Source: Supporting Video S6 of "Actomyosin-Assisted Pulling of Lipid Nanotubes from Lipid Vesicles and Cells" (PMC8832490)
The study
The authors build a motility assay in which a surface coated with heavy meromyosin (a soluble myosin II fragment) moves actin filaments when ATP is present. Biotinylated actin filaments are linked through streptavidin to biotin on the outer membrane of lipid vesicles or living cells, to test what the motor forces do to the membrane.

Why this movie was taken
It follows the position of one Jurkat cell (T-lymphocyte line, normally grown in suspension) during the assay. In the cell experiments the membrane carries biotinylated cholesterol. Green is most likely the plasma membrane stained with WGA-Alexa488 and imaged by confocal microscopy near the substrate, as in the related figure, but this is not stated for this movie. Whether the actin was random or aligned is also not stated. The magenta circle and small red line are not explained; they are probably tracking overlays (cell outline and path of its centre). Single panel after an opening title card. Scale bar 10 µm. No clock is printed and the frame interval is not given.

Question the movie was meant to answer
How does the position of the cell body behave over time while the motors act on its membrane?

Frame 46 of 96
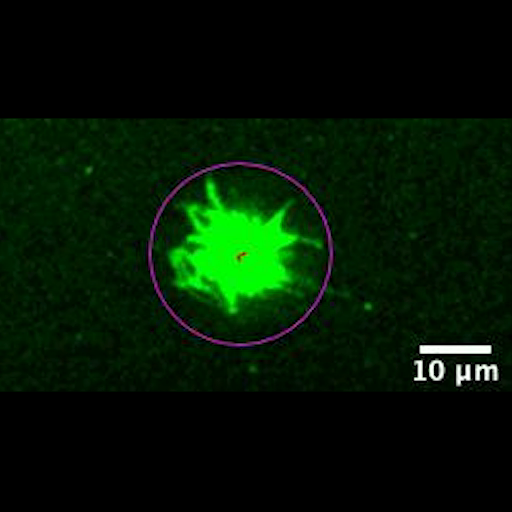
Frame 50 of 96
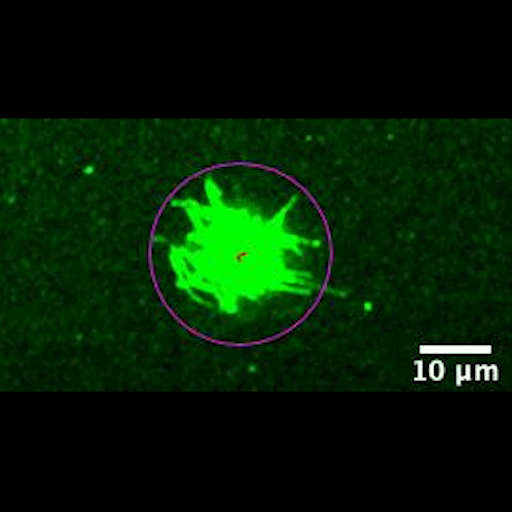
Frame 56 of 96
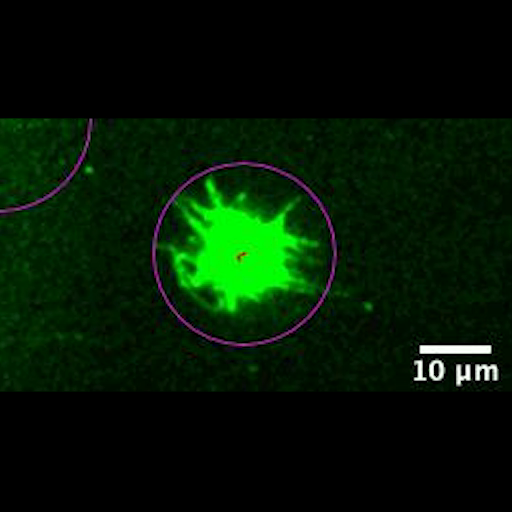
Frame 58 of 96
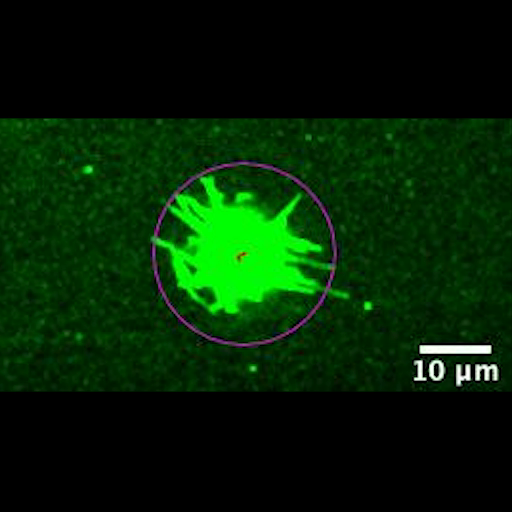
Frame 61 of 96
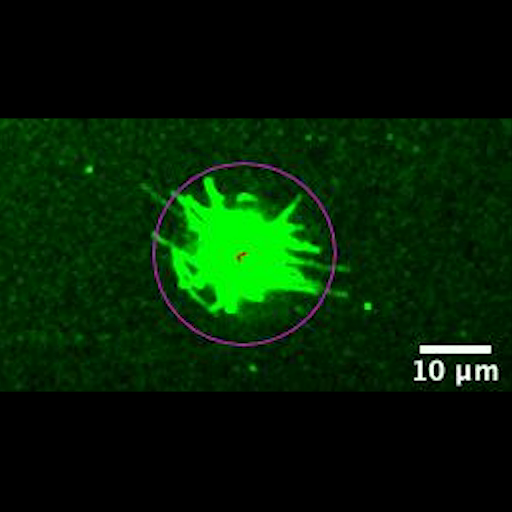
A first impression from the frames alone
A stalled tube and a freshly growing tube sit side by side on the same patch of membrane. Seen: the long tube reaches about 8.5 µm by frame 40 and its tip then stays within about 1 µm through frame 61. Beside it a new strand is about 5-6 µm long by frame 58 and about 8 µm by frame 61. It gains length even as the overall signal falls from 58 to 61, so brightening does not explain the last gain. Inference: a tension rise shared across the whole cell should slow neighbours together. The limit on the long tube is therefore probably local: few myosin heads on its filament, an anchored or ended filament, or stronger membrane-cortex attachment at its base. Actin is unseen, so the newer strand could be a filopodium.

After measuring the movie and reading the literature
One pulled membrane tube stops while another grows
On one T-cell pulled by surface motors, a thin membrane tube stopped lengthening while another about 3.6 µm away grew, and on two other T-cells some tubes also stood still while others on the same cell grew.

What stopped the tube is not tested. The actin filaments that pull are invisible in this movie, and no time-lapse opened varies motors or cortex.

The observation itself holds, for one pair on one cell. The clip has 15 distinct images. The long tube's tip advances about 7 µm over three steps, then stays within about 1 µm for 11 time points. It is at the same place in bright frames 50, 58 and 60, so it did not simply leave focus. About 3.6 µm away a stub, already there at frame 50, extends by about 1.1, 1.5 and 2.2 µm in the last three steps. Only the final step is clean: the image dims, yet the strand lengthens. Another tube at upper left also extends at frame 60.

Still and growing tubes coexist on 3 of 3 Jurkat cells measured. In S5 one tube stays 9.4-11.2 µm for about 300 s while two others extend. In S12 a branch is still for about three minutes while a new tube shoots out and then stops. These are on different sides of the cell, so they do not repeat the adjacent pair. In S12 the two tubes closest together grew at the same time, which counts against neighbours being independent.

I tested coupling by following how far each cell reaches in 24 directions. With the cell average removed, changes 30-45° apart are close to uncorrelated in all three cells. Two limits apply. S5 has a cell-wide component before that removal. At 15° there is weak positive correlation in all three, and the S6 pair is about that far apart, so the test cannot resolve it.

The interpretation is partly supported. One tension stalling every tube at once is excluded here, but tubes under equal tension may still stall at different times if motor numbers differ, and tension spread depends on cell type. The simplest account is that each filament starts and stops by itself, as expected where some myosin heads are inactive; the authors removed such heads by affinity purification, so how many remained is unknown. Attachment at the tube base is a real alternative, since cell actin enters the first part of tubes.

The source prints this cell with both tubes and reports total network length, but not the timing of single tubes. What remains new is small: timing, in three cells, with the cause open.

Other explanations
1. Shared membrane tension stalls the tube. As sole cause about 10%. Against: a neighbour grows at once and little coupling remains beyond 15°. But equal tension does not require equal stall times if motor numbers differ, and the S5 cell-wide component allows a partial role. Tension does not spread in HeLa or chromaffin cells but equilibrates within seconds in bipolar terminals; Jurkat untested.
2. Stronger membrane-cortex attachment or dragged-in cell actin at the base. About 20%. For: cell actin lies in the first part of tubes, and SiR-actin is visible by eye in the long still tube of S13; latrunculin allows tubes from fibroblasts, an endpoint result in another cell type. Against: no direct test in Jurkat, and a tip still gliding against a held base should thin or detach, which is not seen.
3. Tip left focus rather than stopping. About 5%. It is at the same place in bright frames 50, 58 and 60.
4. Strand pre-existing, revealed by brightness. About 10% for the whole gain. For: stub at f50, brightening at f58. Against: f58 to f60 grows while dimming.
5. Strand is a filopodium. About 10%. Against: no tubes without biotinylated cholesterol. Actin is not imaged in S6.
6. Tip blocked by the fixed spot. About 3%. It stops about 2.7 µm short.

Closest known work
Nearest opened: PMC8832490 (source): same assay and cell, unequal tube lengths on one cell; left as new is only the timing, a stopped tube beside a growing one (1 pair) and same-cell cases in S5 and S12.
PMC6494787 (opened, passages): on HMM surfaces only a fraction of filaments move and dead heads are obstacles; no membrane.
PMC11580022 (opened, passages): double-tether test of tension spread, cell-type dependent; optical traps, no Jurkat cells in the passages read.
PMC5524339 (abstract only): filaments move intermittently with a trace of strongly binding mutant myosin; no membrane.
PMC13578904 (abstract only): cyclic growth and retraction of actin in axonal tubes; different pulling.

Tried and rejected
The first tip tracker was captured by the tracking circle and replaced. S12 profiles for the lower shaft, new tube and lower arm reach the end of the line, so only the Y-branch after f34 and growth onsets are used. S5 right tube before f42 is lost to a profile gap, and it read 12.9 µm at f43 before settling. An SiR-actin measurement crashed, so actin there is by eye. The coupling test sees only tubes connected to the body above threshold; its only built-in control is the positive 15° value. My earlier draft said neighbours stop and start independently in all movies; that was too wide and is withdrawn. Searches found no closer paper; they cover titles and abstracts only.

